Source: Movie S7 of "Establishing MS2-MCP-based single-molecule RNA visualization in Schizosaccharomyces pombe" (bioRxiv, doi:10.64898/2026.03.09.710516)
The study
The authors build and test tools for seeing RNA in living fission yeast. An RNA of interest carries stem-loops from the phage MS2; the MS2 coat protein (MCP), fused to the photostable green fluorescent protein tandem StayGold (tdSG), binds them. They vary the promoter driving MCP and its nuclear localization and export signals, and check whether tagging alters the RNA.

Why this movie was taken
It follows one tagged gene over hours. The cells carry rad21 (a cohesin subunit gene) with 24 MS2 stem-loops in its 3'UTR, under its own promoter at the ade6 locus, and MCP-tdSG under the mad3 promoter. Green is MCP-tdSG, both unbound (diffuse background) and bound to tagged RNA. Single panel, widefield, 30 °C; each frame is a deconvolved maximum intensity projection of a Z-stack. Stacks were taken every 5 min; the printed clock runs from 00:00:00 to 03:50:00 (h:min:s). A bleaching correction was applied. No scale bar is given.

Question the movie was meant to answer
How does the green signal in individual cells, including any dots, behave over time, and does it bear any relation to cell growth and division?

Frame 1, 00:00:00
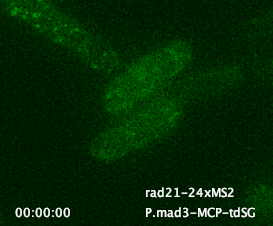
These fission yeast are rod-shaped cells that elongate at their tips and divide by building a septum across the middle. Rad21 is the kleisin subunit of cohesin, which holds sister chromatids together from S phase until separase opens it at anaphase. In fission yeast less than 5% of Rad21 is cleaved at mitosis, so the protein is not replaced wholesale each cycle, yet its mRNA is still periodic, with a peak reported in S phase (PMC10172768). The control is probably through the MBF transcription factor, whose targets switch on in metaphase and off at the end of S phase (PMC12550009). Because fission yeast G1 is short, that window runs from mitosis through septation. Here, each rad21 transcript can gather many MCP-tdSG molecules on its 24 stem-loops and stand out as a dot above unbound MCP. The movie can therefore test whether transcripts come in pulses tied to division.

At the start, neighbouring cells differ, as expected if they are at different cycle stages. The two central cells hold mostly diffuse MCP-tdSG with few convincing puncta, suggesting little tagged RNA; the faint grain is near the noise. The elongated cell or end-to-end pair beside them has many discrete dots spread along its length, consistent with dispersed cytoplasmic mRNAs, though a single frame cannot exclude MCP aggregates. It may be near septation, but no septum or nucleus is marked, so its stage remains a guess.

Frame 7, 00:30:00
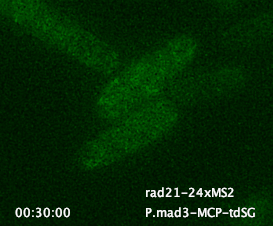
The dotted cell or pair is losing its tagged rad21 mRNA. Its puncta are at least as prominent at 5 min as at the start, then thin out from about 10 min, and few convincing dots remain by 25-30 min. MCP-tdSG itself stays, now spread more evenly, as expected if transcripts are degraded and release their coat protein. Loss within about 20 min suggests that synthesis has dropped and existing mRNA is turning over, the falling side of a pulse. This makes stable MCP aggregates less likely. Focus drift could hide some dots, since this cell's edge softens, but its diffuse signal persists.

The two central cells lengthen by roughly a tenth and show no division, consistent with interphase tip growth. They stay mostly diffuse, with isolated specks that do not persist or build up, so growth alone is not accompanied by rad21 mRNA accumulation here. Whether the decline follows septation in the dotted cell remains unresolved.

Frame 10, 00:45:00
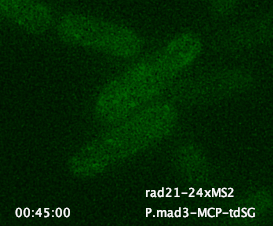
The dotted pair has now divided. At 30 min it is still one straight rod, but by 35 min a dark gap splits it and the daughter nearer the central cells has swung to a new angle. In other work, glucanases digest the septum edge and primary septum, and turgor then snaps the daughters apart, which would explain a change completed within one 5-min step. This settles the earlier doubt about stage: the rod was late in division. Its rad21 puncta were already abundant when filming began, so they peaked at least about 30 min before separation and had mostly gone when the daughters parted. That timing fits a pulse that comes before septation is complete, although the septum and S phase are not marked. Both daughters keep diffuse MCP-tdSG and show only isolated specks, so the transcript pulse has not resumed.

The central cells remain undivided and mostly diffuse, and both are still growing, now about a fifth longer than at the start. The lower one extends mainly at its outer tip; its few specks change between frames and do not yet amount to a rise in rad21 mRNA.

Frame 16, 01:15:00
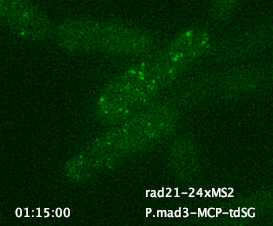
Both central cells have now switched on a rad21 mRNA pulse, after about an hour of growth without one. The lower cell leads: faint puncta appear at 1:00, mostly in one patch of its inner half, and many fill it by 1:05. The upper cell follows about 5 min later, with a few dots at 1:05 and many by 1:10-1:15, when the lower cell's dots are already dimmer. Such a sharp onset suggests a burst of transcription and export, probably MBF-driven, rather than slow accumulation with size. Dots soon reach the tips, as expected for dispersed cytoplasmic mRNAs; no lone nuclear transcription site can be identified.

The pulse starts as growth ends. The lower cell stops lengthening at about 1:00, a quarter longer than at the start, and the upper cell is reaching a similar plateau. In other work, volume growth slows or halts during mitosis and cytokinesis (PMC8221806) and MBF targets are activated in metaphase (PMC12550009), so both cells have probably entered mitosis, though no nucleus is marked. Neither has split. The near-synchrony hints that they are sisters. The recently separated daughter beside them stays diffuse, which argues against a field-wide focus change, while the outer daughter gains only a couple of bright dots late on.

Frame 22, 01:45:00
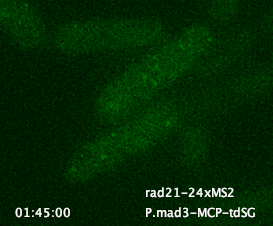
The central cells are now on the falling side of their rad21 mRNA pulse, repeating the dotted pair's earlier decline. The upper cell stays rich in puncta through 1:20, thins from 1:25, keeps a small group just beyond its middle, toward the end away from the lower cell, at 1:30, and is mostly diffuse by 1:45. Its strong dots fall to about a third within 15-20 min of the peak, probably because transcription shuts off while mRNA decay continues. Half-lives of about 10 to 96 min have been estimated for the least stable fission yeast mRNAs, a group enriched for cell-cycle-regulated genes (PMC1885965), so this would be near the fast end. Diffuse MCP-tdSG persists, so loss of the coat protein is not the cause. The lower cell's tail is uneven: few dots remain at 1:30-1:35, several are visible again at 1:40, and a few at 1:45, perhaps residual synthesis or focus variation.

Neither central cell has visibly separated, about 30-40 min after its peak, and neither has lengthened since about 1:20. Growth is still paused, as expected if mitosis and septation are under way. The inner daughter, by contrast, extends at the end away from its division site, consistent with old-end growth, without a comparable rad21 pulse.

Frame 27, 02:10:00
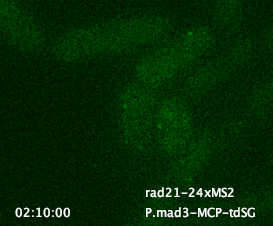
Both central cells have now divided, the step their rad21 pulses seemed to foreshadow. The lower cell's daughters part between 1:50 and 1:55 and the upper cell's between 2:05 and 2:10, each hinging sharply, about 50-60 min after their first peaks. Each pulse therefore began well before separation, compatible with onset in mitosis rather than after daughters are born.

Just before separation, at 1:50, the lower cell's tagged mRNA rises again and is lopsided: about ten bright puncta fill the inner half, but only about three lie in the outer one. A closed septum would separate the cytoplasms and let each daughter nucleus express rad21 independently, though no septum is marked and tilt could contribute. This second rise also shows that the lower cell's decline was not final.

The inner daughter still has dots at 1:55 but few by 2:00. Because puncta dim and outlines soften field-wide at 2:00-2:05, defocus may exaggerate this loss. At 2:10 the crowded daughters are shoved aside, and the lower cell's outer daughter can no longer be identified confidently.

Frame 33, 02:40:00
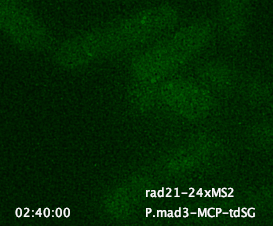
The new daughters are mostly in a low-rad21-mRNA state. Over the 30 min after the second division they hold diffuse MCP-tdSG with at most a few puncta each, such as the two or three in the uppermost daughter at 2:20 and a tight bright cluster beside it at 2:35 that has faded by 2:40. These dots change from frame to frame without building up, so they could be residual or sporadic transcripts; cells without MS2 loops also show an occasional speck. That fits one main pulse before division followed by silence in early interphase, probably G2. Soft outlines and grainy signal mean that weak mRNAs may be missed.

The daughters are still being rearranged. Two swing from steep to more oblique positions by 2:25, probably through crowding and growth pressure. As they move up they leave behind a blurred neighbour that stays in place and was present before the central cells divided, so it is not one of their daughters. A further cell enters view beyond it at 2:35-2:40.

The long undivided rod, probably the first pair's inner daughter, is still growing, about 10% longer than at 2:10 and now close to the length at which the central cells stopped growing and pulsed. Two discrete dots at 2:40 could be the start of its next pulse, but one frame cannot establish that.

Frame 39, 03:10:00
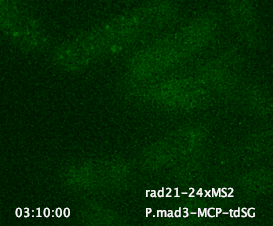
The long undivided rod has entered its own rad21 mRNA pulse, so the two dots at 2:40 were probably its leading edge. Its puncta stay sparse at 2:45-2:50, then become abundant at 2:55, mostly in the half away from the new daughters. By 3:00 they crowd the middle and inner part instead, and they become fewer from 3:05, though several remain at 3:10. This shift could reflect transcript movement, unequal output from two nuclei after mitosis, or tilt through focus; nothing here separates these. The rod has nearly stopped lengthening since 2:40, so this pulse also accompanies a growth pause, at about the length the central cells had reached, which supports a start around mitosis.

The neighbouring cell beyond its outer end, possibly its sister, follows with clear puncta at 3:05-3:10. Closely timed pulses would fit sisters sharing a cycle phase. If the rod is the first pair's inner daughter, at least about 2 h 50 min separates successive pulses, plausibly one cell cycle.

The recently divided daughters remain diffuse, supporting cycle-linked expression, although their blur could hide weak mRNAs. Neither pulsing cell has visibly separated.

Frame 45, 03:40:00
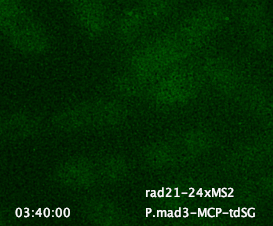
The long rod has almost certainly divided, completing the sequence its rad21 mRNA pulse foreshadowed. Its puncta thin to a small cluster near the outer end at 3:15, then to one or two dots there by 3:25-3:30. Between 3:30 and 3:35 its outer half leaves its old position and a cell lies at a new angle where the rod was straight, the same abrupt hinging as before; by 3:40 the pieces stand apart. Separation thus comes about 30-40 min after the 2:55-3:00 peak, sooner than the central cells' 50-60 min, so the pulse-to-separation delay varies or the peaks are imprecise at this focus.

The neighbour beyond it also loses its dots by 3:25, a short pulse, but its separation cannot be judged. The earlier daughters stay diffuse; one gains a small cluster at 3:20 that is gone by 3:25, probably a sporadic burst. Diffuse cells appear below the rod at 3:20, displaced from elsewhere or another layer, so their lineage is unknown.

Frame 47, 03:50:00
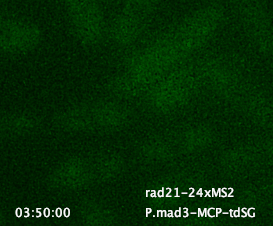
The cells end the movie mainly in the low-rad21-mRNA state, with MCP-tdSG diffuse and no sustained new pulse. The two bodies that replaced the long rod still stand apart at 3:45 and 3:50, which supports its separation. A few dots in the one nearer the crowded daughters at 3:40 are mostly gone by 3:45, when the other, probably its sister, carries a tight cluster of about three at one end; that too has vanished by 3:50. The cluster could be a few residual or sporadic transcripts, but one frame cannot show a pulse.

The neighbour that pulsed at 3:05-3:10 turns abruptly and becomes a short, isolated body between 3:45 and 3:50. This may be its own separation, about 40-45 min after its dots appeared, although crowding cannot be excluded and only one frame shows it. The bleaching-corrected signal is now so noisy and blurred that missing dots are weak evidence of silence.

Overall, rad21 mRNA rises in pulses that begin around the time cells stop lengthening, precede daughter separation by roughly 30-60 min, and fall while MCP-tdSG persists. This supports cycle-linked transcription with rapid mRNA turnover, probably starting in mitosis and extending toward septation and G1/S, although only a few cells were followed and no stage was marked.

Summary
Fission yeast cells express rad21, a cohesin subunit gene, periodically. Here each tagged rad21 mRNA gathers MCP-tdSG into a dot, so dots report transcripts and the diffuse signal is mostly unbound coat protein. At 0:00 one rod is full of dispersed dots; they thin from about 0:10, few remain by 0:25-0:30, and its daughters hinge apart by 0:35. The two central cells elongate by about a quarter in an hour with few dots, then fill with them at 1:05-1:15, just as they stop lengthening. The upper cell is mostly clear by 1:45; the lower keeps some and rises again at 1:50. They separate at 1:50-1:55 (lower) and 2:05-2:10 (upper), and their daughters stay largely diffuse. A long rod, probably a daughter of the first division, grows until about 2:40, pulses at 2:55-3:00 and almost certainly divides at 3:30-3:35. Diffuse MCP-tdSG persists throughout, so the dots probably disappear because transcription falls and existing mRNA decays.

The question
The movie answers largely yes, for a few cells. Individual cells alternate between diffuse signal and bursts of dots, and each followed burst precedes daughter separation: by at least 30 min in the first rod (0:00-0:05 to 0:35), 50-60 min in the central cells (1:05-1:15 to 1:55-2:10), and 30-40 min in the long rod (2:55-3:00 to 3:35). Growing cells do not build up dots gradually (0:00-0:55); bursts begin around the end of elongation, and new daughters stay mostly diffuse (2:10-2:40). In other work, growth slows or halts in mitosis and cytokinesis (PMC8221806) and MBF targets switch on in metaphase (PMC12550009), so expression probably starts in mitosis, before septation is complete. Only four divisions were followed, no septum, nucleus or S-phase marker assigns the stage, and blur and noise after about 2:00 make missing dots and late lineages uncertain.

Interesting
1. Before separation, the lower central cell holds many more dots in one half (about ten against three at 1:50). Two daughter nuclei, isolated by a closed septum, may express rad21 independently. Confidence is low, because tilt could mimic this; add septum and nuclear markers and count dots in 3D.

2. Most dots vanish within about 20 min, suggesting decay near the fast end for fission yeast mRNAs (about 10 to 96 min half-lives among the least stable, PMC1885965), which would sharpen the pulse. Confidence is moderate: focus contributes, and MS2 loops can alter stability. Shut off transcription, then compare tagged and untagged mRNA by single-molecule FISH.

3. The central cells pulse within about 5-10 min of each other as growth stops, and the long rod pulses at a similar length, but the lower cell clears unevenly and rises again before dividing. Mitotic entry could set onset while bursting or decay varies between cells. Confidence is moderate for the onset, low for the second rise, and kinship is unproven. Track known sisters with a spindle or nuclear marker, and test whether pulses need MBF using mutants of its subunits or binding sites.

